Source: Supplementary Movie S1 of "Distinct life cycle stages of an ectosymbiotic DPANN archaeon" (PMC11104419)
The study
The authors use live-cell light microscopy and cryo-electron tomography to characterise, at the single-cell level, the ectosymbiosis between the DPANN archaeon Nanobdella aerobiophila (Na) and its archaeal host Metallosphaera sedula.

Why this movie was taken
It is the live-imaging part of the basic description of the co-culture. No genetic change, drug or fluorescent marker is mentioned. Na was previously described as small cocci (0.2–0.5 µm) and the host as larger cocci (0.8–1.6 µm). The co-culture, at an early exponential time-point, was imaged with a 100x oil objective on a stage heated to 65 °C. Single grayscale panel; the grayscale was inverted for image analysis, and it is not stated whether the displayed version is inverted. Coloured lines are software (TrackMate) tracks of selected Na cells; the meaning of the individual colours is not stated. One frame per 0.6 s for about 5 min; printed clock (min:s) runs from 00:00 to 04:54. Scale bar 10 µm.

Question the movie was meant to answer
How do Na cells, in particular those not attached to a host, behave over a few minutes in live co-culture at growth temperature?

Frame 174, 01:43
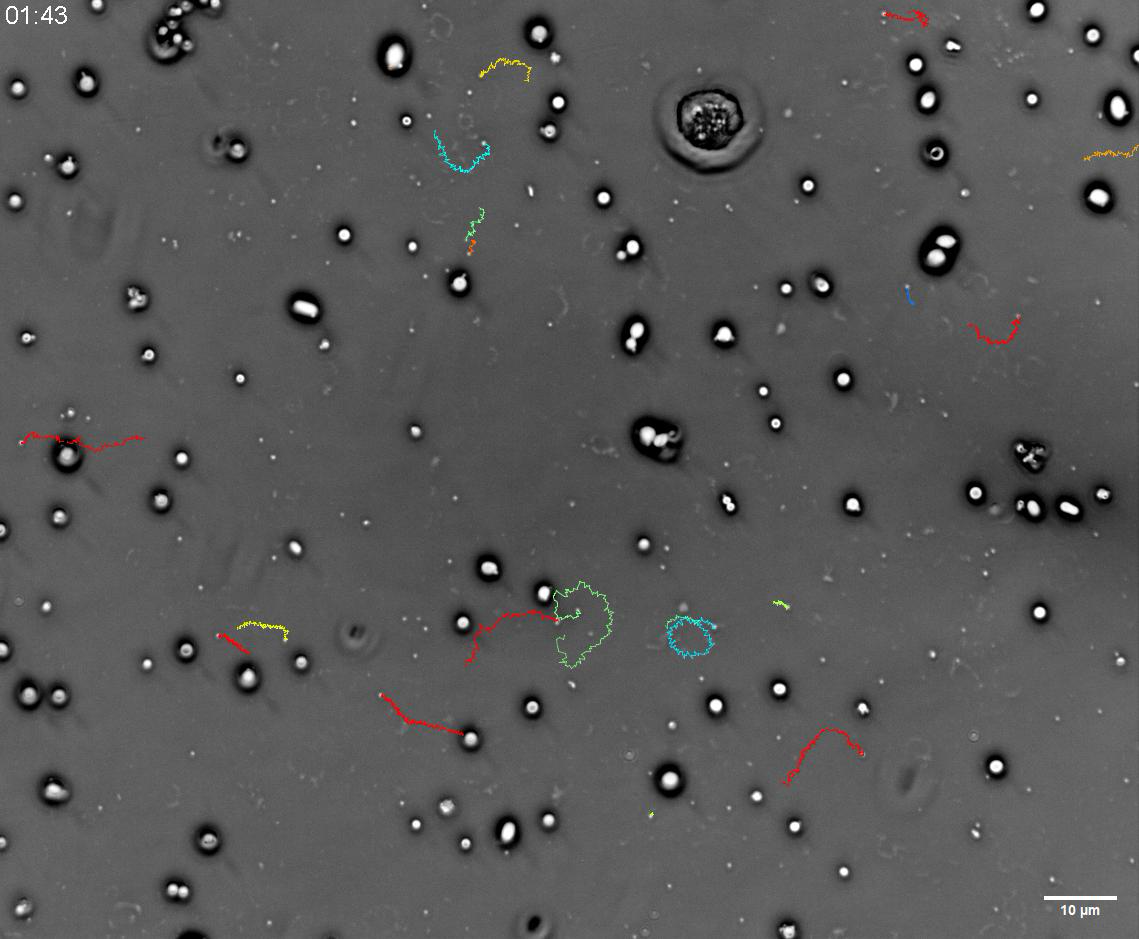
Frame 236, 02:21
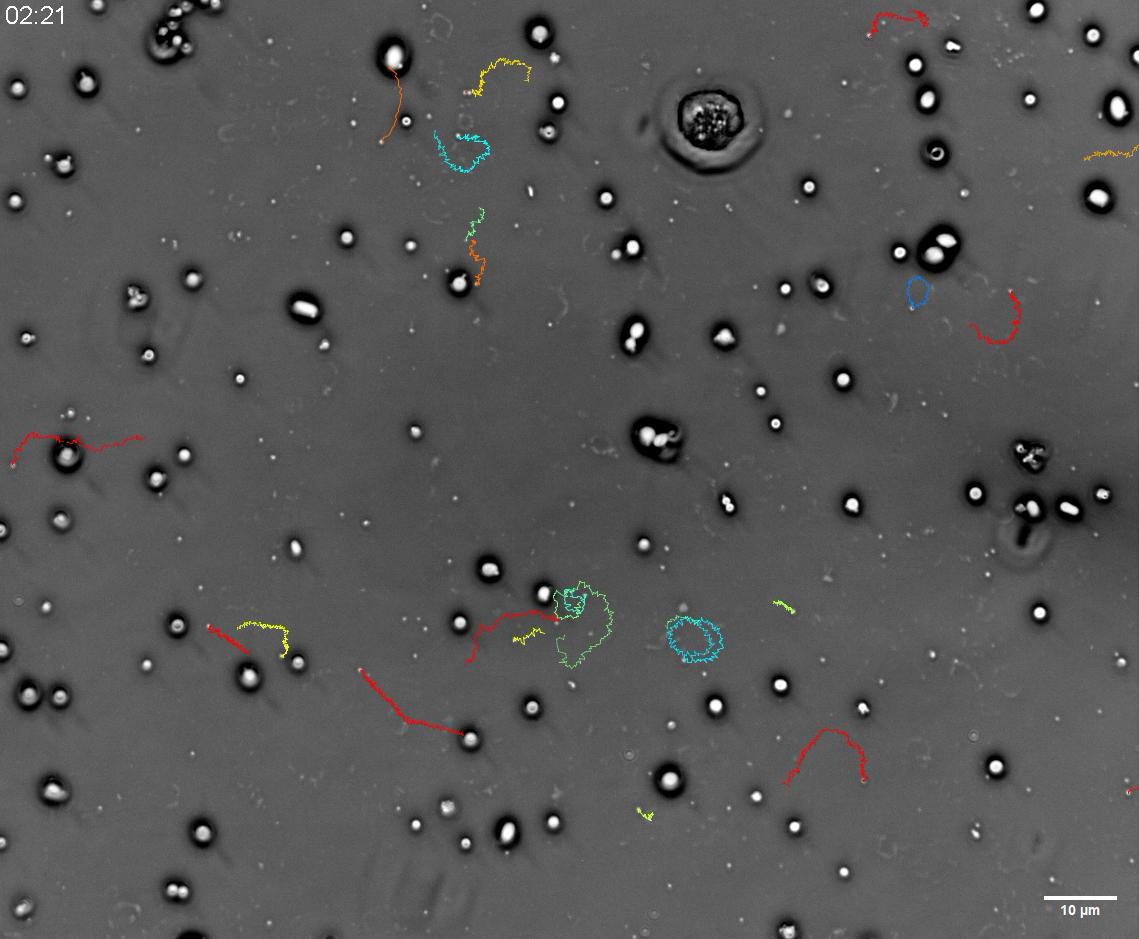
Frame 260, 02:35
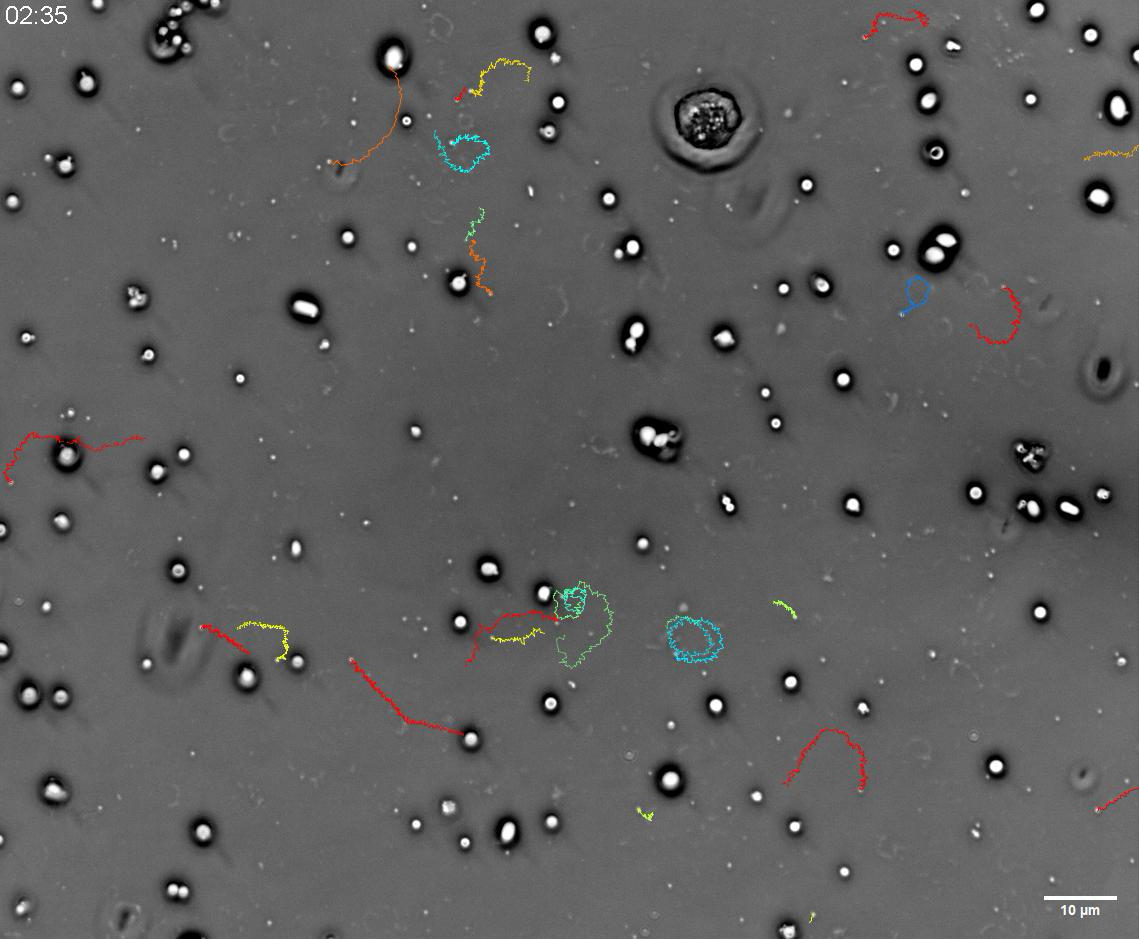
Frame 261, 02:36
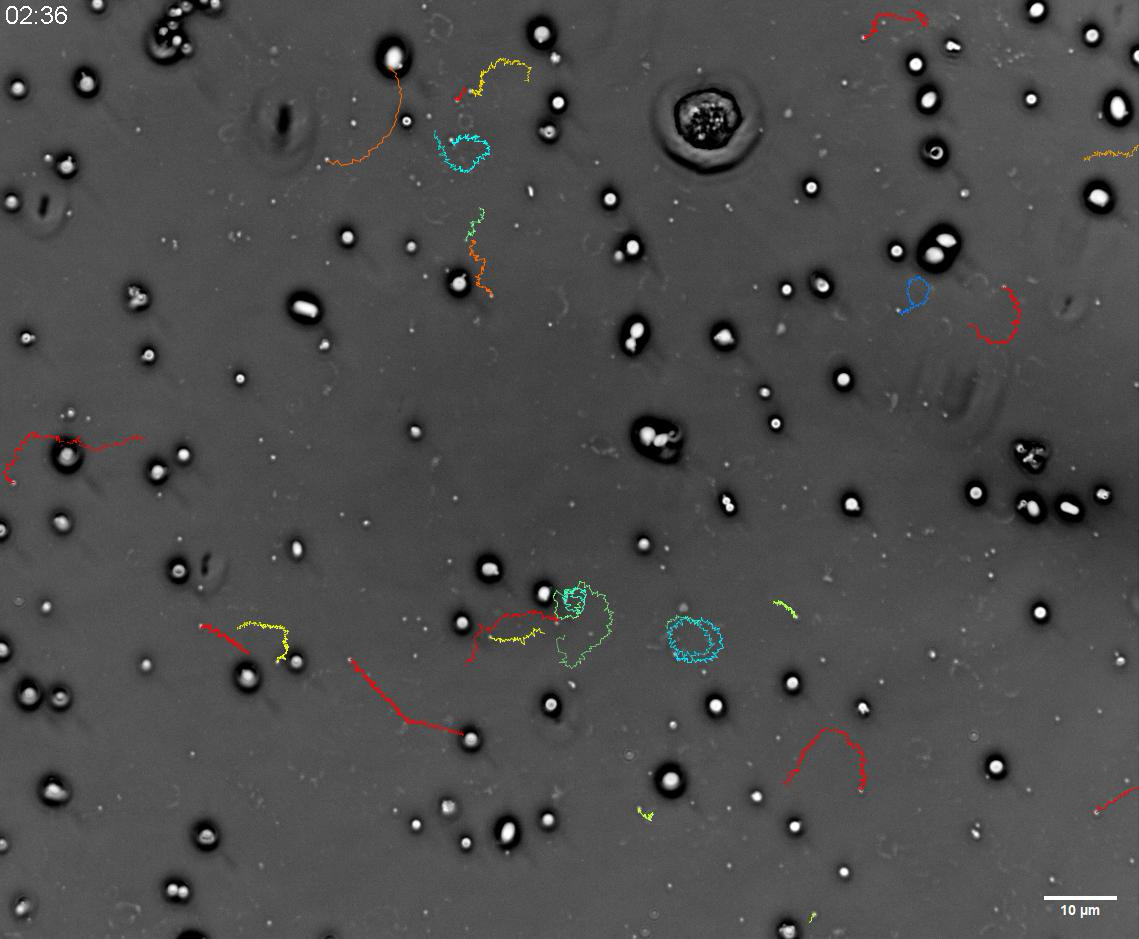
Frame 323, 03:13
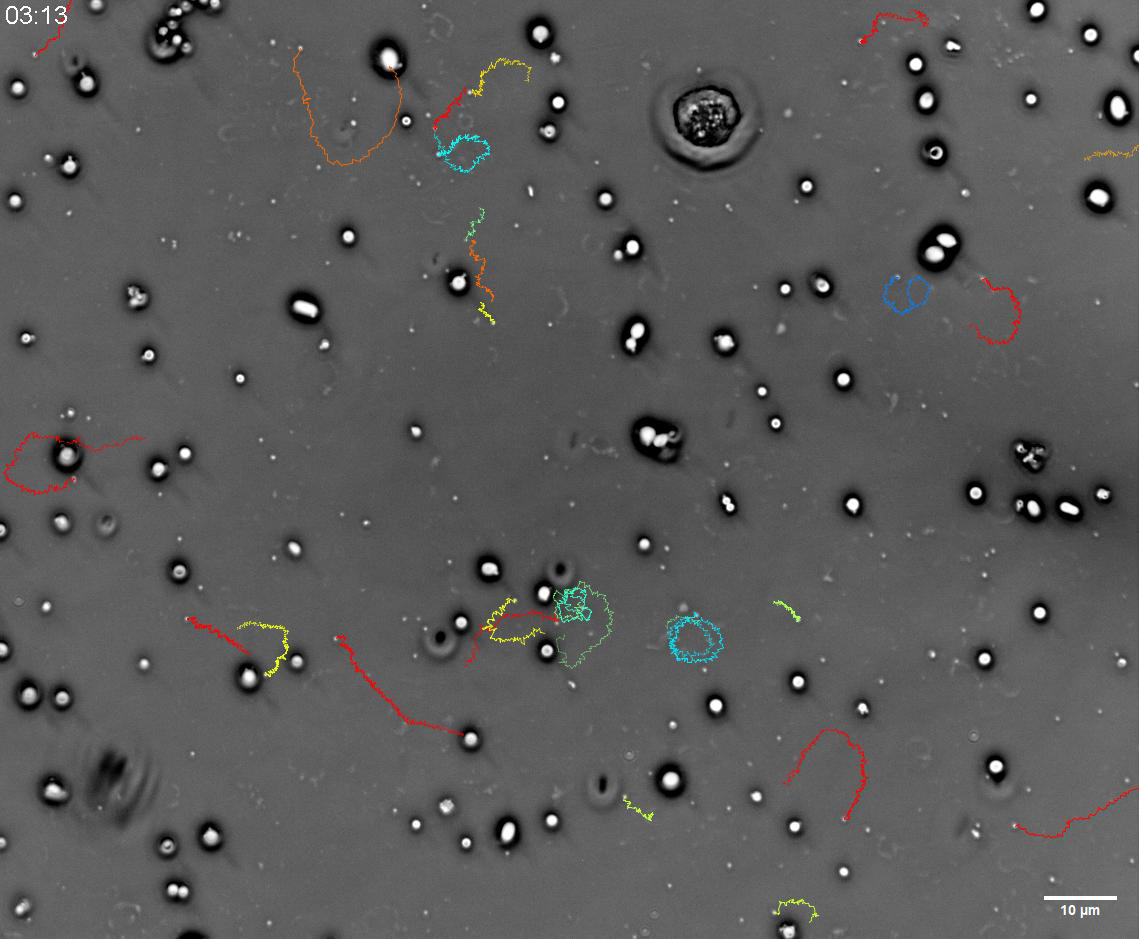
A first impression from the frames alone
Tight looping tends to occur next to hosts, which could be a local search. The V-path cell makes a wide arc before it touches the small host (about 01:40). It then circles with a 3-4 µm diameter beside that host for about two minutes and later leaves in a straighter run. At least three other cells also curl or loop within a few micrometres of a host. No directed homing would be needed if turning simply increased near hosts, through a diffusible cue, a host-deposited coating or local adhesion. The main counterexample is the long circler, which loops in fairly open space. Selected tracks and crowded hosts could also produce the association by chance.

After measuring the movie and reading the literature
Tiny archaea loop with no clear host preference
Free cells of a tiny host-dependent archaeon sometimes swim in loops, but over 22 tracked paths in one movie turning was not measurably tighter near host cells, although one cell did tighten its loops after touching a host and a weak effect cannot be excluded.

The decisive controls (host-free, dead-host, a second movie) do not exist, so the cause of looping stays untested. What this movie can test is whether turning is tighter near hosts. Over 22 path pieces, it is not measurably so.

The recording is sound: stage jitter is 0.08 px and nothing drifts. Of the four cells named, two loop. The green V-path cell makes a counter-clockwise arc of about 4 µm radius, touches a small host, then makes three loops of 1.1-1.7 µm radius beside it. The blue cell near the paired host circles clockwise at about 2.4 µm, centred 5.0 µm from the host. The upper-half cell has a net turn of only 23°. The lower-margin cell makes one arc of about 100° and leaves.

I counted nine loops in four pieces. Three are centred within 4 µm of a host, all from green; 27% of the field is that close. Curvature against host distance gives rho -0.04, against +0.03 ± 0.13 for the same tracks placed at random on the same host map (p = 0.30); six other settings agree. An artificial doubling of curvature near hosts would be caught 97% of the time, a 1.5-fold rise only 53%. Three results lean towards the first reader without reaching significance: 13 of 18 pieces have a negative trend (p = 0.12), tight points lie a little closer to hosts than expected (p = 0.16), and green does tighten after contact. Green also turns as tightly 7.9 µm from any host, and two other cells that reached hosts did not circle.

The three clear small loopers each keep one handedness: green 15/15 blocks, cyan 13/13, blue 6/6. Green's does not change on meeting or leaving the host. This is not a rule for all cells: 9 of 16 testable pieces are mixed, and the shuffle test overstates significance because neighbouring blocks are correlated.

A persistent individual swimming habit fits best. Circling near glass, known in Helicobacter (PMC7834020), is a reasonable but inferred cause; neither depth nor archaellum rotation was measured.

The source reports motility and speed, shows these tracks in Figure 1A and speculates about host encounter, but its text, figure, graphical abstract and supplement legend give no loop or host-distance analysis. What remains is a modest description, and one cell worth following up.

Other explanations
A. Turning rises near hosts (first reader): about 10%. For: green goes from R about 4 µm to 1.0-1.9 µm beside the host; 13 of 18 pieces lean the predicted way, not significantly (Wilcoxon p = 0.12); tight points lie somewhat closer to hosts than the null (p = 0.16). Against: no pooled trend; green also turns at R 1.0 µm 7.9 µm from hosts. Sensitivity: a twofold rise within 4 µm would be detected 97% of the time, 1.5-fold 53%, 1.25-fold 22%, so a weak effect is open.
B. Contact changes the gait of an individual cell: about 12%. For: 1 cell, green. Against: in 2 other approaches no circling followed: the yellow cell ends at the same small host about frame 345, the red one reaches the paired host about frame 430. Untested: needs many contacts.
C. Passive wrapping around the host body: about 5%. For: the lower-margin arc (1 cell). Against: green and blue loops are beside the host, not round it.
D. Stage drift, splice or tracking artefact: under 3%; jitter 0.08 px, cells visible at the track tips.

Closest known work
Nearest opened: PMC11104419 (source): same movie, motility and host-encounter speculation; no curvature, handedness or host-distance analysis. PMC7834020 (opened at passages): H. pylori circles near glass, clockwise as pusher and counter-clockwise as puller; same kind of behaviour, different organism and appendage, and direct mode identification that is missing here.
What is left as new: only a description of looping in a DPANN archaeon and a negative test for strong host dependence in one movie.
PMC11420986 (opened at passages): related YN1, no motility seen; cites Kato et al. as finding free N. aerobiophila not motile, against this source. PMC4307647 (opened; only a reference to Herzog & Wirth 2012 found, that paper not opened). PMC4438609 and PMC6422982 (search abstracts only): E. coli circles near surfaces; swimmers trapped around a sphere.

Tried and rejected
Following coloured tips automatically gave fragments; first stitching mis-drew green, yellow-mid and cyan, replaced by spot detection plus hand-read waypoints. Per-cell medians go opposite to the search idea (rho +0.13, p = 0.57); dropping green gives pooled rho +0.04, dropping cyan -0.08. Limits: about 15-60% of frames per path are interpolated; drifting hosts are not in the map (a mobile host passes near green about frames 310-400); hosts' dark halos hinder detection at contact; smoothed paths give net speeds below the paper's instantaneous ones.

